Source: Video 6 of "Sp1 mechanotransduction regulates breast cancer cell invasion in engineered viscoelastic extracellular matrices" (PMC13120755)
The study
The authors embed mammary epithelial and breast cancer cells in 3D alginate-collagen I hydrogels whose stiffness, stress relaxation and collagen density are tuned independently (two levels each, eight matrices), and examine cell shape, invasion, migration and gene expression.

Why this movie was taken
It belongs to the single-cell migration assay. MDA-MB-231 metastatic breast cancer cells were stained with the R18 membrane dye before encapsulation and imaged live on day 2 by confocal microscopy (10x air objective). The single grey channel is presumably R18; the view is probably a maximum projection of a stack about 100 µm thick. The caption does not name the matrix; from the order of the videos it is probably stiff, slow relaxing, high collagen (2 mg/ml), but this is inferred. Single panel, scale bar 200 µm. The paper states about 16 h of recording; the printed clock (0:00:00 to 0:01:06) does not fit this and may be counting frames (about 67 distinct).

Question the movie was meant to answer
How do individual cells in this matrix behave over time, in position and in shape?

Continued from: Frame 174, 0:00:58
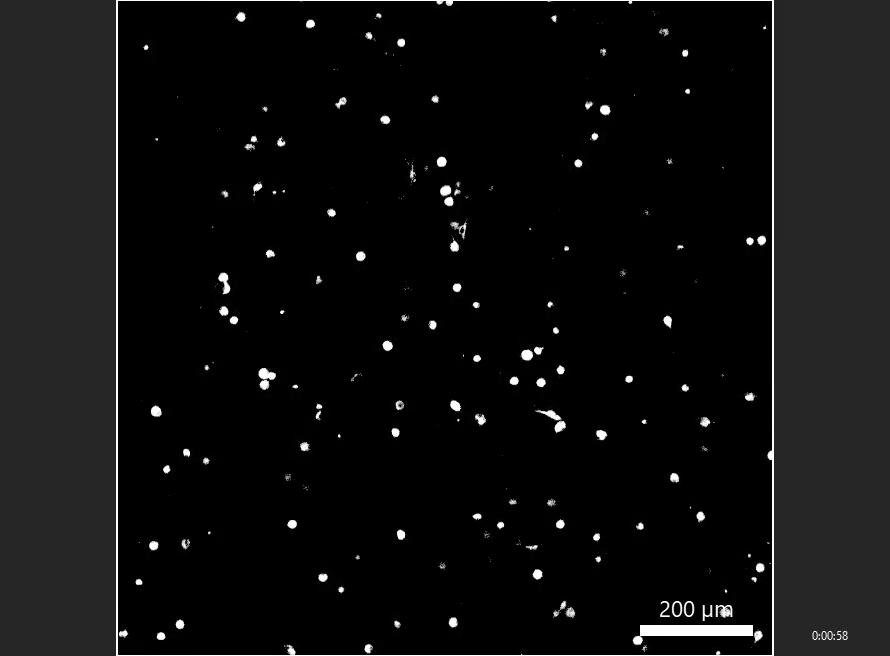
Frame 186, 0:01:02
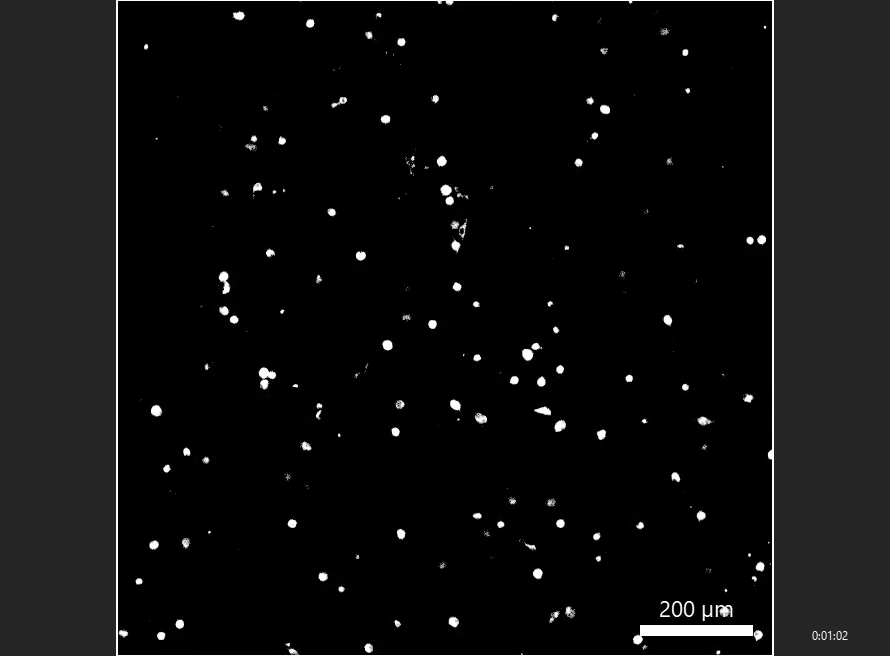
The cell below the parting pair completes its departure: it pulls free of the rounded neighbour it had reached and continues as a separate wedge-shaped cell. The two were apart before they touched, so their contact was temporary. The departing cell's tip hardly advances. Instead its rear lets go early and is drawn in, shortening the cell from about 45 to 30 µm while the round neighbour stays put, as expected if the front keeps its collagen grip and actomyosin contracts the rear. Above the scale bar, the branched cell likewise leaves the round neighbour it had pressed against, moving about 16 µm on in its original direction.

In the central group, the left cell keeps its spindle for most of the interval, then gathers late into a patchier, more compact form toward its upper end, recentring nearly 20 µm away. The lowest cell sprouts a short tip opposite its former arm, reversing polarity again without moving. Farther up and to the left, a small cell stretches its tail, which then thins near the body, leaving a bulb at its end.

Most rounded cells remain caged.

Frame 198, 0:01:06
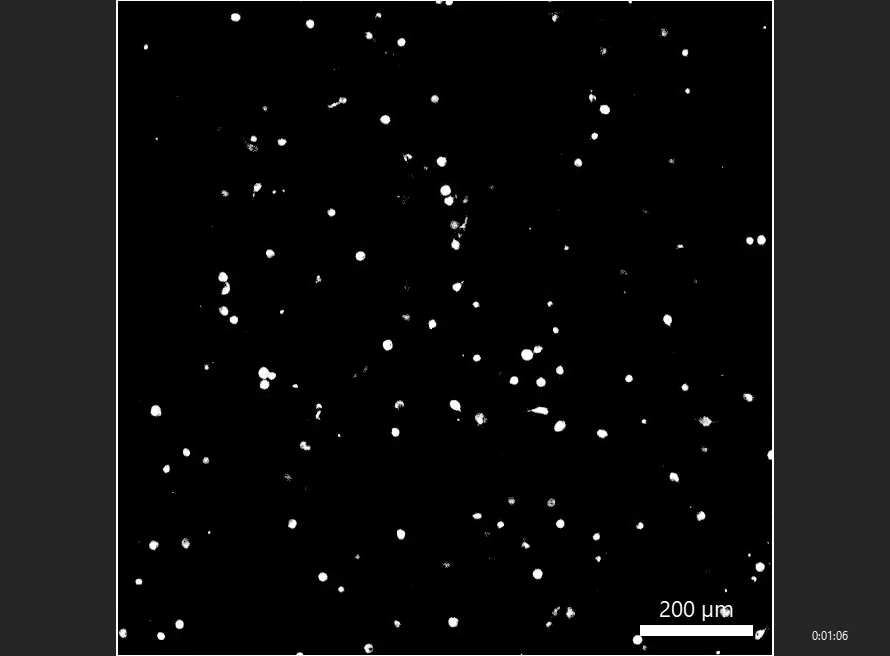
Rounded cells can still be recruited, even this late. The round cell beneath the central group, an earlier target of its neighbour's processes, stays round for most of the interval, then abruptly becomes a short spindle pointing up toward the group. By the end it has drawn back to a teardrop with a stub and has hardly moved, so its grip was probably too brief to pull the body through the alginate. The spread cell above also lengthens late and partly retracts, while the left cell gathers its patchy form into a more compact body about 15 µm away.

The newly freed wedge-shaped cell re-extends its tip and its rear follows a few micrometres, which supports a live, polarised crawler. The small cell to the upper left stretches its tail by several micrometres more, with little body advance.

Most rounded cells remain where they began. In this matrix, cells change shape far more readily than they travel; weak adhesion, confinement or poor viability could each hold the static majority.

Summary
MDA-MB-231 cells in this gel probably grip collagen I through integrins and contract with actomyosin, while the alginate mesh resists the cell body. Most stay round and hold position from 0:00:00 to 0:01:06 (perhaps 16 h). Roughly two dozen, of about 115 bodies, change shape or move, and about ten shift by more than a cell diameter. The central cell loses its long process by 0:00:06 without following it, while the left cell of the group above moves into its own process. The branched cell above the scale bar spreads by 0:00:12 and crawls about 105 µm from its start, passing a neighbour. Right of centre, a rounded cell becomes two near-equal bodies at 0:00:18, probably by division, which part after 0:00:32; near the upper right two bodies separate at 0:00:28. The left cell of the central group keeps changing direction. At the right edge, an elongated cell contracts onto a resident round cell by 0:00:49. By 0:01:02 a cell below the parting pair has left the neighbour it had reached. Round cells can still extend at 0:01:06.

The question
Most cells stay round and nearly stationary, following only the slight field drift (about 3 µm). A minority change shape repeatedly and reversibly, and fewer relocate, in short steps that mix elongation with rounding. Shape change does not guarantee travel: the central cell's process (0:00:00 to 0:00:06) vanishes with its body in place, whereas the branched cell above the scale bar elongates and relocates (0:00:12 to 0:01:06).

The movie answers the question partly. Behaviour is clear at the level of single cells, but the uncertain frame interval prevents reliable speeds, a projection would hide depth movement and can merge overlapping cells, and fine tips may fall below detection. It cannot say why most cells are static, nor, without the matrices of the other movies, which gel property matters.

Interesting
1. Two movers differ in persistence. The left cell of the central group covers about 200 µm between the frames above but ends only about 60 µm from its start, whereas the branched cell covers about 120 µm and ends about 105 µm away. Cells in plastic matrices can open lasting channels with their protrusions (PMC6175826), so the first may be reusing tracks, or it may lack stable polarity. The paths are fairly certain, the cause is not. Imaging collagen by reflectance with tracer beads would show whether cells retrace paths.

2. Cells that part have different histories. The pair right of centre probably arose by division, since a body about 20 µm across gives two of about 15 µm, near half the volume each. The upper-right pair could be a division or two overlapping cells. The pair below was separate at the start, met and parted. Contact repulsion is therefore only one possible reason to separate. A nuclear label would settle the divisions, and a contact-repulsion inhibitor would test the rest.

3. Movers sit among static neighbours in the same gel, and some cells activate late or after a long pause. Local collagen or yielding, cell-cycle stage or viability could set this. The heterogeneity is clear, its source a guess. A viability dye, a cell-cycle reporter and local bead microrheology on tracked cells would separate these.

